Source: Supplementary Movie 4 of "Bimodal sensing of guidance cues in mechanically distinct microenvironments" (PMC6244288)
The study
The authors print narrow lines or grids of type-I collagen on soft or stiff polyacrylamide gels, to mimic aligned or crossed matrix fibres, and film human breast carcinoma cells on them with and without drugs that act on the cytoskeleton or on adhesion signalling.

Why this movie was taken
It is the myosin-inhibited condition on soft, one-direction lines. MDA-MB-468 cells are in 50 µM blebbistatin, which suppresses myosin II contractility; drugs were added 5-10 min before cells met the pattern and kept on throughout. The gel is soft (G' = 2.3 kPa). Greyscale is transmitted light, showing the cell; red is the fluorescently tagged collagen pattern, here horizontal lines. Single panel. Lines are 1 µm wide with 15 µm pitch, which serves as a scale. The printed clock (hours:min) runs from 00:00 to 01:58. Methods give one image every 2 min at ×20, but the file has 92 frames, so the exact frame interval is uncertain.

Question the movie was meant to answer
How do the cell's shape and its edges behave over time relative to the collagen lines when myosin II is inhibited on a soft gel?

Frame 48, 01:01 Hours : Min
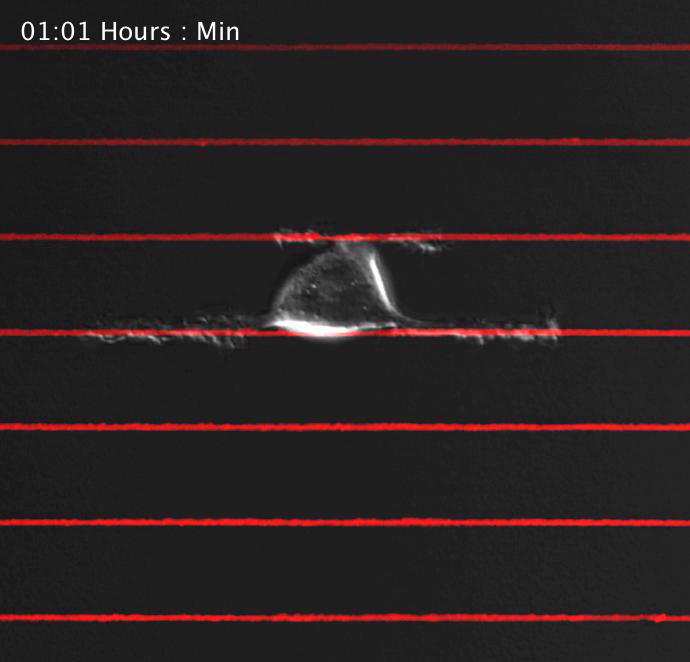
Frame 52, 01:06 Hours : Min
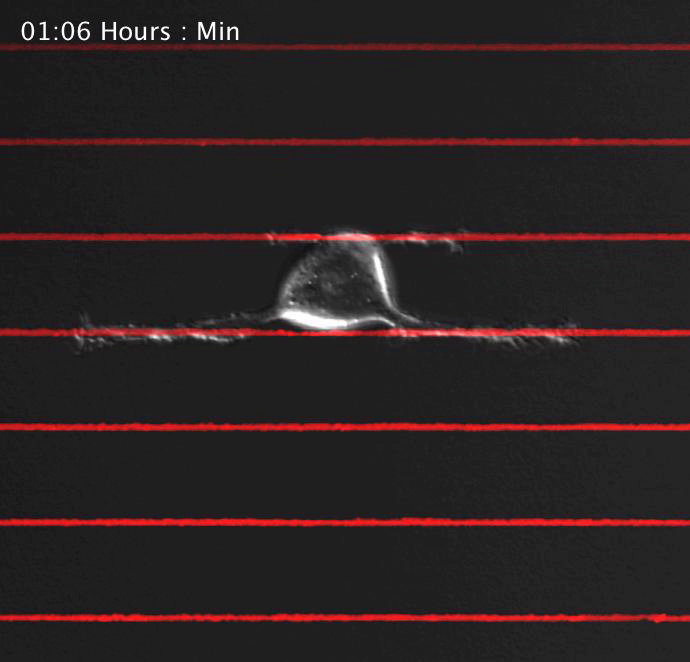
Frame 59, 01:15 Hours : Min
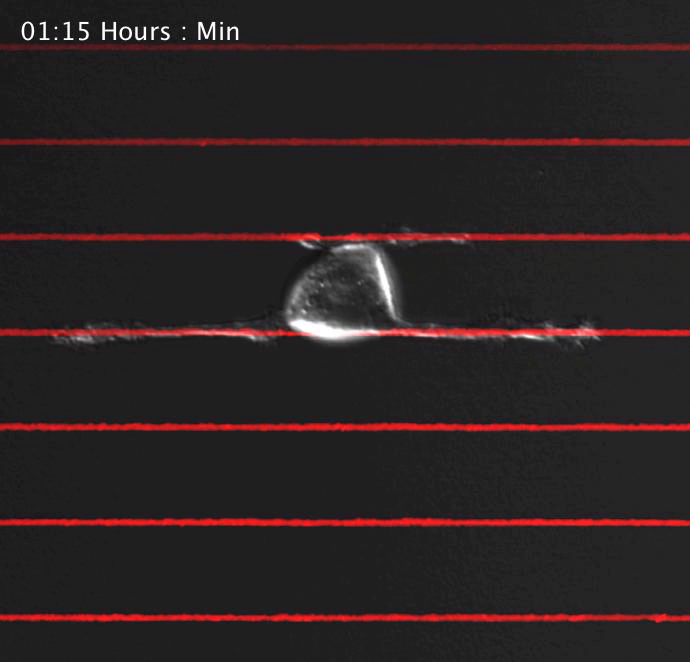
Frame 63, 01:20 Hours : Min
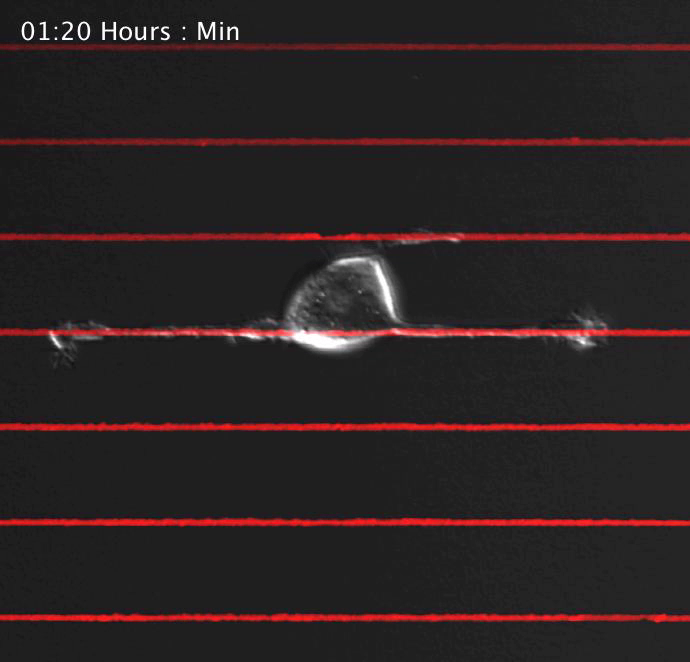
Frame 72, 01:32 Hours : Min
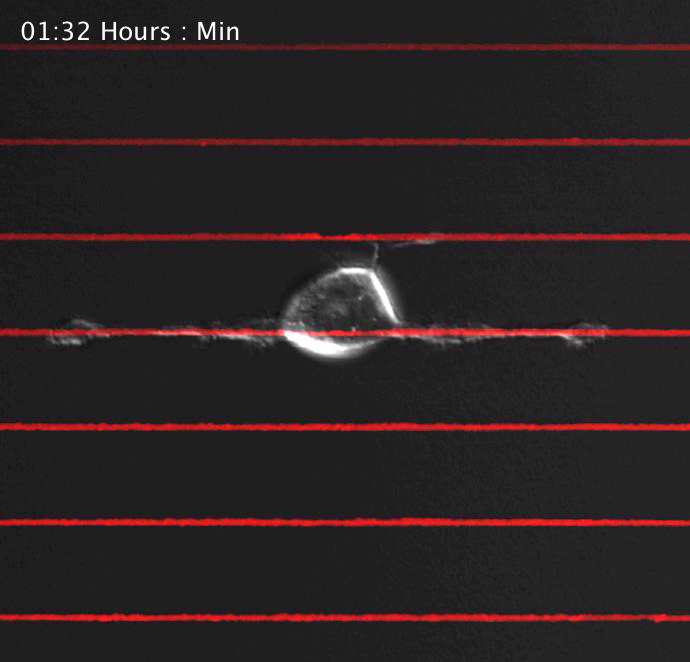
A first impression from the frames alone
The cell appears to change state at about 01:06-01:20, when elongation stops as the side foothold fails, even though the lost arms should free membrane. Seen in frames and measured in the notes: the original-line span grows from about 60 to 86 µm between 00:42 and 01:15. It then plateaus at 88-90 µm and falls to about 82-84 µm. Second-strip span peaks near 31 µm at 01:06 and starts to collapse by 01:15. Combined extent on both strips therefore peaks around 01:06-01:15, and the original-line plateau starts just as the second strip is being lost. Inference: if strips compete for a limited pool of membrane or actin, withdrawing one strip should help the other. Instead growth stops on both, with the weaker foothold retracting first and the long arms only after about 01:47. A global fall in protrusion or adhesion, or a rise in tension, fits this order better than a tug-of-war between strips. The notes treat the bridge loss and the plateau as separate events.

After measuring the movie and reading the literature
Cell stops stretching as side foothold fails
In one myosin-blocked cancer cell holding two collagen lines, growth along the main line stopped at about the time its side foothold gave way, and neither main arm sped up for the next 15 minutes or so, although one grew again later; the cause was not tested.

What is missing comes first. The movie holds one cell and one loss of a side foothold (1 of 1), none of the five other movies opened repeats it, and no tension, actin or adhesion signal was recorded. The cause is untested.

The timing itself is real. The cell stretched along one collagen line and gained a second foothold on the neighbouring line. The original-line span grew from 60 µm at 42 min to 88.6 at 79 min, stayed near 87-90, and ended at 83; the second-line span peaked at 32.5 µm at 69 min, and its left arm was gone by about 79 min.

The order is finer than still frames showed. The left second arm turned at 67 min, and the left shaft on the other line quieted at 68.7 min. Main growth slowed from 1.16 to 0.55 µm/min, then reached zero at 75-78 min, as the body left the second line at 76-80 min. Some decline thus preceded the release, which is unlikely to be the sole cause.

A simple tug-of-war predicts that the surviving arms speed up. They did not for about 15 min, and velocities show no negative relation. But several measurements count against one global switch. Only one of two shafts quieted early; the right tip became livelier at 72-80 min. The main arms still grew while the left second arm withdrew, and at 94-104 min the right main arm advanced at 0.63 µm/min while the right second arm shortened at 0.55. Two of four velocity pairs were not above their null. A staggered decline fits best; a late exchange of material is possible.

A fall in protrusion or adhesion and exhaustion of membrane both fit, and transmitted light cannot separate them. Light or a change in imaging may contribute: background brightness stopped drifting near 65 min. Cells with no second parallel foothold also shrank or detached late in 3 of 5 movies: Movie 1 (DMSO), Movie 2 (DMSO) and Movie 10 (formin inhibitor). In Movie 5, also with blebbistatin, the cell kept losing and regrowing arms over 107 min.

The paper appears to plot this cell's main-line plateau in Supplementary Fig. 5, with the second line cropped away and protrusion called smooth. The nearest opened work shows tension limiting protrusion across neutrophils (PMC4900667); spreading cells use up membrane reserve (PMC3728925). What is left as new is one timing in one cell, most simply an ordinary end of spreading.

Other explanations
1. Membrane reserve used up, tension rises, growth stops everywhere: about 25%. For: combined extent is near its maximum when growth ends, and shafts thin while length still grows; published biology allows it. Against: losing the second arms and rounding should return membrane, yet growth did not resume promptly. Reserve and tension were not measured; transmitted light cannot separate this from the best reading.

2. Foothold loss itself causes the halt, through body fall-back or pull on the arms: about 12%. For: the main plateau (75-78 min) coincides with the body drop (76-80 min), and the right shaft quiets then. Against: left shaft quieting and slower growth begin at 67-69 min.

3. Independent arms, each with a finite length or lifetime, timing coincident: about 15%. For: break and quieting times differ by arm, two velocity pairs are not above their null, n=1. Against: two pairs are weakly positive.

4. Tug-of-war for a limited pool: about 8%. For: main arms grew at 67-76 min while the left second arm withdrew; late exchange at 94-104 min, right main +0.63 and right second -0.55 µm/min. Against: no speeding up for about 15 min after the loss, no negative velocity relation.

5. Light, drug or imaging change as a trigger: not excluded, and may underlie the best reading. Blebbistatin is light sensitive (established knowledge). Background brightness stopped drifting near 65 min. Cells without blebbistatin also shrank or detached late in Movies 1, 2 and 10, so the drug is not required for late shrinking.

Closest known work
Nearest opened: PMC4900667 (passages). In neutrophils protrusion raises membrane tension, which limits actin assembly elsewhere in the cell. Same: protrusions coupled across a cell. Differs: neutrophils, no two-line geometry, tension manipulated directly.

PMC3728925 (passages): spreading epithelial cells use excess membrane and mechanics level off. Same: end of spreading linked to membrane reserve. Differs: flat spreading, no arm loss.

PMC7265309 (passages): dendritic cells retract surplus protrusions through microtubules, Lfc and myosin. Same: several arms, some lost. Differs: the surviving arm carries on, and myosin is needed, which is inhibited here.

PMC6244288 (source, opened): plots the main-line plateau, apparently of this cell.

PMC5305267 (abstract opening only): model of tension as inhibitor of polarization.

Left as new: only the timing, in one cell, between loss of a second parallel line and the end of growth on the first.

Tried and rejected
First tip tracer broke at gaps; replaced by outermost-edge tracing after one script failed on syntax. Two-break fits left wide intervals for the main arms, so one-break fits in four windows were added; both are reported. The whole-frame difference drop at frames 62-66 was set aside because background flicker also falls; local arm flicker was used. Sector texture area in Movie 5 was contaminated by neighbouring cells and is not used. Drift, field edge and repeated frames rejected as causes. An earlier draft said all four arms grew fastest at 54-67 min; the rates show this for the two main arms only. Searches on competing arms and MDA-MB lines gave little of relevance.

